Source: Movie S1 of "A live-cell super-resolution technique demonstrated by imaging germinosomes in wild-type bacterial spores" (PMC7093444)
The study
The authors combine annular illumination with rescan confocal microscopy, a single-scan super-resolution method, and use it to film live Bacillus subtilis spores during germination experiments.

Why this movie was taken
It shows the raw data behind one time point of the time lapse. The spores have a wild-type coat, which is autofluorescent, and carry the germinant receptor subunit GerKB fused to sGFP (green). In the time lapses, spores sat on agarose with the germinant mixture AGFK (asparagine, glucose, fructose, potassium); the medium used to make this spore, and its germination stage, are not stated. Eight fluorescence scans, 2 s each, were taken at equal intervals within every 5 min and averaged; the 8 frames are presumably one such series. No clock is printed. Left: raw image, with low signal-to-noise. Right: the same scan after noise filtering. Inset, bottom left: averaged image. The white circle marks the area being followed. Scale bars 450 nm.

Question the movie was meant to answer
How does the GerKB-sGFP signal in the circled area compare from one scan to the next, in intensity and position?

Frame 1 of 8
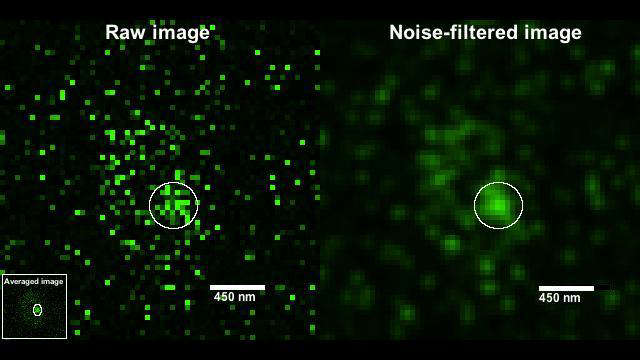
A dormant Bacillus subtilis spore keeps a dehydrated core inside an inner membrane, wrapped by a peptidoglycan cortex and a protein coat. GerKB is an integral inner-membrane subunit of the GerK germinant receptor. In other work, GerK and the other receptors gather with the scaffold lipoprotein GerD into one or a few clusters, called germinosomes. With AGFK, GerK and GerB act together: germinant binding leads to ion and Ca-dipicolinic acid release, then cortex breakdown and core rehydration. Such clusters have been reported to disperse after germination begins. These eight scans test something narrower, whether the GerKB-sGFP signal holds its place and strength within one time point.

In this scan, GerKB-sGFP is probably concentrated in one germinosome-like focus: signal is densest inside the circle, and filtering resolves it into a spot roughly 200–250 nm across, close to what the optics would make of a smaller cluster. A weaker, patchy arc beside it probably marks more of the spore, but coat autofluorescence, scattered GerKB-sGFP and out-of-focus light cannot be separated here. Few photons are collected per scan, so the gaps within the focus need not be structure, and isolated bright specks elsewhere are likely noise. One scan cannot show whether this spore is dormant or germinating.

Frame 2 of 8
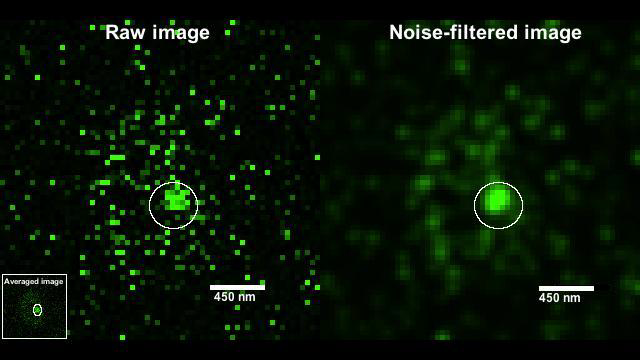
The GerKB-sGFP cluster has stayed in place: about 40 s later, if the eight scans are evenly spaced over 5 min, a focus again fills the same part of the spore, while most specks around it have rearranged as noise would. That repeat strengthens the case for a real, germinosome-like assembly in the inner membrane, and nothing here suggests its receptors are dispersing.

The focus is brighter and more compact, and its centre lies roughly 30–60 nm from its earlier place, about one pixel. Receptors might have packed more tightly, but new GerKB need not have arrived. With so few photons, counting noise, sGFP blinking or a small drift of the spore in position or focus could explain both changes. The gaps seen earlier have largely filled, supporting the view that they were not structure. The weaker signal beside and below the focus remains patchy, so its source is still unresolved.

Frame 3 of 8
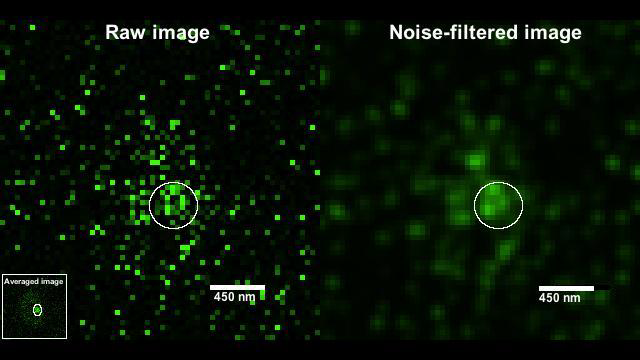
The GerKB-sGFP assembly persists at the same site but gives a weaker signal about 40 s on. The filtered signal inside the circle has fallen by roughly a quarter and is also weaker than in the first scan, the focus has spread to about 250 nm, gaps have reopened within it, and its centre has moved by no more than about a pixel. The compact focus of the second scan has not lasted, which weakens the idea that receptors had packed more tightly. In other work, lipids in a dormant spore's inner membrane are largely immobile and the receptor spot stays in one place (PMC8943000), which also makes rapid packing and loosening unlikely if this spore is still dormant.

Signal has become denser just beside the focus, and a spot nearly as bright appears roughly 350 nm away. Receptors leaving the cluster could do this, but so could low photon counts, sGFP blinking, a small focus shift or coat autofluorescence. Dispersal or bleaching should leave the focus weak in later scans, whereas a fluctuation could reverse.

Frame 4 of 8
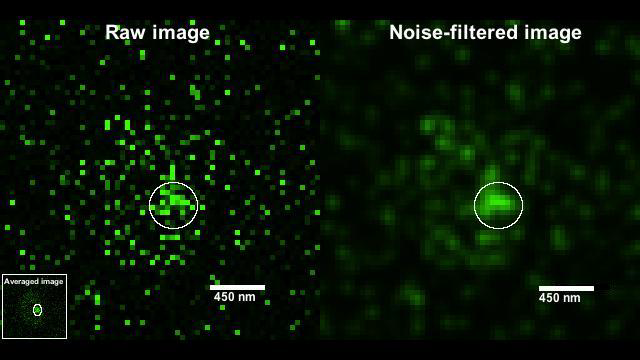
The GerKB-sGFP cluster has regained much of its signal without leaving its site. About 40 s on, the focus is again compact and about as strong as in the first scan, though clearly less bright at its peak than in the second, with its centre within about a pixel (40 nm) of its last position. This recovery argues against lasting dispersal or bleaching as the cause of the earlier dimming. Counting noise, sGFP blinking or a small focus shift explains a dip and return more simply than receptors leaving and regrouping, though these cannot be told apart here. The focus looks wider than tall, but so few photons say little about the cluster's shape.

The spot seen 350 nm away no longer rivals the focus: only patches about half as bright or less remain there, so it was probably a fluctuation and not a second stable cluster. Weak, patchy signal now spreads over an area about 1 µm wide and somewhat longer, about the size of a spore. It is probably coat autofluorescence plus scattered GerKB-sGFP, and would place the cluster off-centre, as membrane-bound receptors could be.

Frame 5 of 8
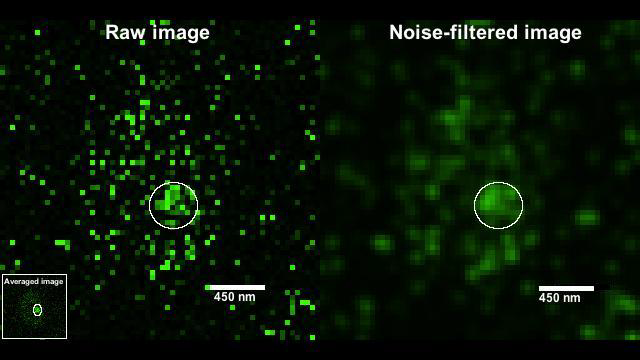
The GerKB-sGFP cluster holds its site while its signal dips again, so it persists without a steady trend in strength. About 40 s on, the filtered focus has dimmed clearly and its centre has shifted by only about a pixel (40 nm), yet the raw scan still shows its densest group of lit pixels inside the circle. From the first scan the filtered focus has risen, fallen, risen and fallen in turn, and is now about as weak as in the third. Bleaching or receptor dispersal should give a lasting fall, so counting noise, sGFP blinking or small focus changes remain likelier, though a modest underlying loss could hide beneath them.

The brightest raw pixels now run up and down instead of sideways, so the wider shape noted in the last scan was probably chance. Patchy signal away from the focus has rearranged too, with denser patches above and below that match no lasting second cluster. Only the circled assembly recurs in all five scans, which is why averaging them should bring it out.

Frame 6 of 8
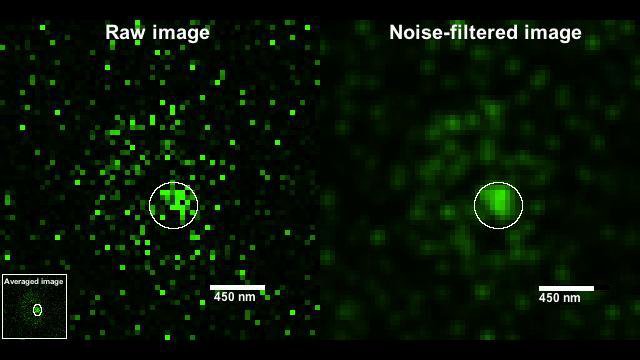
The GerKB-sGFP cluster is still assembled at its site, and its signal has recovered again. About 40 s on, the filtered focus is clearly brighter and compact, roughly 200 nm across, with its centre about one pixel (20–45 nm) from the last scan and still inside the circle. A second recovery after a dip makes progressive bleaching or receptor dispersal a still poorer explanation and leaves less room for a hidden loss. The alternating rise and fall need not be a receptor rhythm: six independent random values would alternate this way about one time in six. Counting noise, sGFP blinking or small focus changes remain enough.

The brightest pixels inside the circle form a new irregular pattern, so they do not map receptors within the cluster. The denser patches above and below have broken up, while weak signal still surrounds the focus, mostly to one side. This supports an off-centre cluster in the spore, with coat autofluorescence probably contributing to the surrounding signal.

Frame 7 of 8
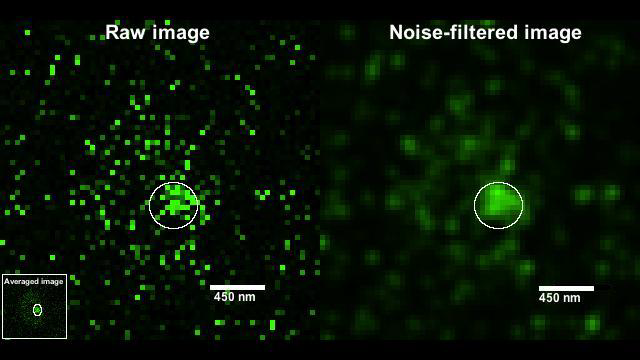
The GerKB-sGFP cluster stays assembled and in place, and this time its signal does not fall back. About 40 s on, the filtered focus is about as bright at its peak as in the last scan but covers more area, so the signal inside the circle is the strongest so far, about 15% above the last scan. Its centre has moved by only about 10 nm. The alternating rise and fall has therefore broken, as expected if it was chance and not a receptor rhythm. Seven scans in, neither bleaching nor dispersal has produced a lasting loss.

The focus is broader, roughly 250–300 nm, and reaches toward one edge of the circle. Receptors spreading through the inner membrane could widen it, but spreading alone should not add signal, and earlier widening reversed, so low photon counts, sGFP blinking or a slight focus change remain likelier. Weak signal has again rearranged into new spots but still lies mostly to one side of the focus, consistent with an off-centre cluster in a faintly autofluorescent spore.

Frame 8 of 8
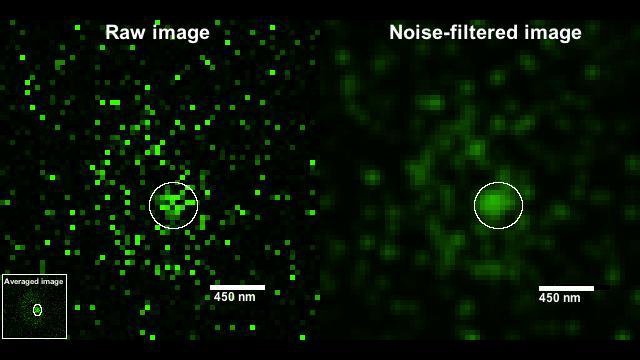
The GerKB-sGFP cluster ends the series weaker but still assembled and at its site, giving no sign that its receptors dispersed during this time point. In the last scan the filtered signal inside the circle drops by nearly a third, from the strongest of the series back to the level of the third and fifth scans, and the focus is more compact, about 200–250 nm across, with its centre roughly one pixel (30–50 nm) back from the circle's edge. The broadening seen in the previous scan has therefore reversed, so it probably was not receptors spreading through the inner membrane. The drop itself is no deeper than the two earlier dips that recovered, but with no later scan its reversal cannot be checked.

Across all eight scans the signal rises and falls without a steady trend, while the centre stays within the circle. That fits a stable germinosome-like assembly sampled with few photons, and averaging the scans should cut random noise nearly threefold. Weak signal now forms a patchy arc beside the focus, perhaps part of the autofluorescent coat, though scattered GerKB-sGFP remains possible. Five minutes of stability does not show whether this spore is dormant or germinating, and averaging would hide any brief rearrangement.

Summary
GerKB is a subunit of GerK, a germinant receptor in the spore's inner membrane. In other work, GerK and other receptors gather with GerD into germinosomes, GerK and GerB act together in the response to AGFK (PMC4366231), and clusters can disperse after germination begins. Here GerKB-sGFP forms one recurring, germinosome-like focus, about 200–300 nm across after filtering, which is close to the optical limit, so the cluster itself may be smaller. If the scans are evenly spaced, they are about 40 s apart (no clock is printed). Relative to its eight-scan mean, the filtered signal inside the circle is near average in scans 1, 4 and 6 (0, 120 and 200 s), above it in scan 2 (40 s; sharpest peak) and scan 7 (240 s; broadest and strongest in total, about 20% above), and about 12–15% below it in scans 3, 5 and 8 (80, 160 and 280 s). The first two dips and the broadening reversed; the last dip ends the series. The movie therefore shows a cluster persisting within one time point, with no visible germination step. Weak patchy signal around it probably includes coat autofluorescence.

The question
For position, the answer is fairly clear: in all eight scans the densest GerKB-sGFP signal lies inside the circle, and its filtered centre shifts by about 10–50 nm per scan, roughly one pixel or less. Counting noise explains part of this; slight spore drift or small confined motion of the cluster cannot be excluded.

For intensity, the focus varies by about 13% (standard deviation) around its mean, with no steady trend. Scaling up the scan-to-scan noise of weaker parts of the image predicts about that much, so counting noise alone could be enough. The rest of the spore stays within about 6% and does not rise and fall with the focus, which gives no support to a shared change in illumination or spore focus. The scans argue against strong progressive bleaching or lasting dispersal, but a net change of up to roughly a third could be hidden, and displayed brightness does not measure receptor number.

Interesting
Averaging the scans brings out a patchy, roughly oval body about 1 by 1.4 µm, dimmer near its middle, with the focus on one side of it; weak signal is stronger on the same side of the focus in all eight scans. The pattern recurs between separate halves of the series, so it is not only noise. The rim may be coat autofluorescence, with the cluster on the inner membrane beneath; I am fairly sure of the offset, unsure of the source. Spores lacking sGFP, and coat-defective spores carrying GerKB-sGFP, would separate coat from receptor signal, and mapping many spores would test for a preferred site.

Persistence alone does not date this spore. In the paper's companion time lapse, a phase-bright spore holds two foci, both still clear in the first phase-dark scan (15 min), then largely lost by about 35 min. A stable focus therefore fits dormancy or the minutes just after germination; phase contrast of this spore would decide.

No second focus recurs in every scan here, and the first barely moves. GerD or an immobile inner membrane may hold most detectable GerKB in one assembly; I am fairly sure of the single recurring focus in this view, unsure of the cause. Z-stacks would reveal foci out of plane, and tracking against fixed spores, with and without GerD and before and after AGFK, would test the anchoring.

